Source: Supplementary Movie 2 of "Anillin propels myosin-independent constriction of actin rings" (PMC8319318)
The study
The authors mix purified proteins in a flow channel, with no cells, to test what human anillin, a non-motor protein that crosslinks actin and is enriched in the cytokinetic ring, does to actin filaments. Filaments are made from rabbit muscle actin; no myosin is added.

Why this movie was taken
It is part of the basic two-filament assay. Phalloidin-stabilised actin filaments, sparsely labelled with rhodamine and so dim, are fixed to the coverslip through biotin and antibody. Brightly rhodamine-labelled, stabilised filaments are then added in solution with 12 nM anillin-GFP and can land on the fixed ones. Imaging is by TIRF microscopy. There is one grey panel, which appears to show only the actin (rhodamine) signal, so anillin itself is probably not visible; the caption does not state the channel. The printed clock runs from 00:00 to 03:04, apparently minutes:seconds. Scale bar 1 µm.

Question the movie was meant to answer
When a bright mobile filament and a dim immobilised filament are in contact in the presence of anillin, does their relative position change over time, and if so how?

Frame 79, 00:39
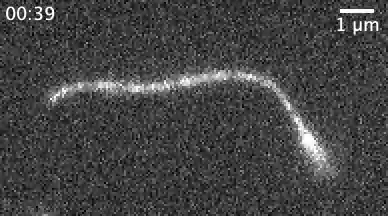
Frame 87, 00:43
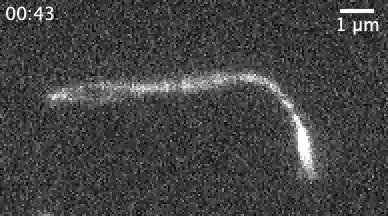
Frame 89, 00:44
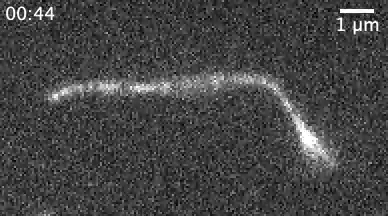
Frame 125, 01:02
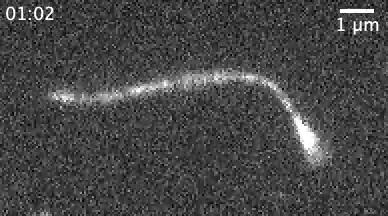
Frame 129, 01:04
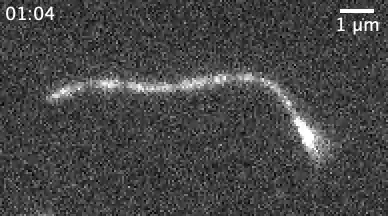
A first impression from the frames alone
A captured filament slides about 1 µm in one direction, without a motor, until the two tips nearly align. Seen: the newcomer's inner edge moves toward the bend and its outer tip draws back by a similar amount. Its length stays near 1.5 µm and the arm stays put. Overlap grows from about 0.4–0.5 µm to about 1.45 µm, with no clear slip back beyond the blur of the ends. Tail folding would shorten the filament, and free thermal diffusion should reverse, so neither fits well. Inference: binding energy gained by anillin in a longer overlap pulls the newcomer inward. Anillin is not visible here, and this is one pair. Directed motion is the question the assay was built to ask, so it is important but not unexpected for the study.

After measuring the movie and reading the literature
Captured actin filament slides inward without a motor
In one filament pair, a short actin filament that lands on the end of a fixed one, with the linker protein anillin present, slides about 1 µm in one direction until the two ends line up, which is the paper's own headline result for this very movie.

The tests that this movie cannot give come first: it has no anillin signal, no measure of channel flow, and one filament pair. It can show movement, not its cause.

The movement is as the first reader described. A short bright filament lands on the free end of a dim anchored filament at about 37-39 s. Its inner end then advances about 1.05 µm toward the bend and its outer tip withdraws about 0.8 µm, ending level with the anchored tip. Overlap rises from about 0.35 to 1.43 µm, with no backward step above 0.044 µm in 9-frame averages. The stage and arm do not drift: uncovered speckles shift by no more than 0.03 µm. Two measurements are less tidy. Apparent length first rises from 1.17 to 1.44 µm before holding steady, probably because the waving free tail is blurred, and the outer tip hardly slows while the inner end slows from about 12 to 4.5 nm/s. The movie ends as the tips align, so it does not show that sliding stops there.

The other movies agree. In Movie 3 one pair of free filaments widens its overlap from about 0.7 to about 2 µm while the joined length shrinks. In Movie 1, 2 of 2 measured, fully overlapping filaments only jitter. In Movie 4, without anillin, stills show no obvious sliding or lasting bundling.

The best explanation is the authors': diffusible anillin links push toward longer overlap against friction. It rests on their controls, which I read but did not re-measure: no sliding without anillin, sliding in AMP-PNP, both polarities sliding, and trap forces that fall with overlap. Sliding in AMP-PNP was slower, which leaves myosin unlikely but is worth stating; the doubting reviewer was finally satisfied. The first reader's driver, binding energy, is partly supported: the authors favour the entropy of confined anillin and add binding as a further component.

Nothing here is new. The text cites this movie for the result, and Fig. 1i, j appear to show this same event, rotated, with its kymograph. Fig. 1m, n and Fig. S1 give kinetics and counts, eight immobilised-filament events in five experiments. A later paper reports the same behaviour of actin on microtubules with anillin.

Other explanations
(a) Free diffusion that happened to go one way: against, about 1.05 µm with backward steps no more than 0.044 µm, while 2 of 2 Movie 1 filaments wander back and forth; one pair only; about 2%. (b) Stage drift: tested, no more than 0.03 µm; excluded. Residual flow: not measurable here, and filaments and anillin are flushed in together, so it is not excluded by this movie; against it, in the paper's events movement always lengthens overlap; about 3%. (c) Contaminating myosin (0.15% by mass spectrometry; a reviewer pressed this and was later satisfied): against, AMP-PNP and polarity data; but sliding in AMP-PNP was slower (median time constant near 105 s at 24 nM anillin against near 16-37 s at 12 nM with ATP, Fig. S1i, read by eye); about 2%. (d) Tail folding or shortening: against, length does not fall and both ends move; under 1%. (e) Depletion attraction: against, the immobilised assay has no methylcellulose, and no bundling without anillin with it; under 1%. (f) Tail settling into the TIRF field: explains early length underestimate, not 1 µm of inner-end movement.

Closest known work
PMC8319318 (opened, the source): the same event, reported and plotted as a kymograph; nothing is left as new. PMC12402178 (opened at passages; 2025): an actin filament partially overlapping a microtubule slides, with anillin, until overlap is maximal; same behaviour, different partner filament. The source cites earlier diffusible microtubule crosslinkers behaving as a confined gas (its refs 38, 39); I did not open those papers, and my searches did not return them.

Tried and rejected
A whole-mask brightness threshold for Movie 3's overlap failed; a profile along the contour worked, though touching neighbours spoil some frames (e.g. 234, 270) and a second bright stretch near one filament's end is unexplained. Using the dark gap between speckles as a drift measure failed once the newcomer covered it; cross-correlation of uncovered speckles replaced it. Not testable: whether sliding stops at full overlap, flow in the channel, and anillin amount in the overlap.

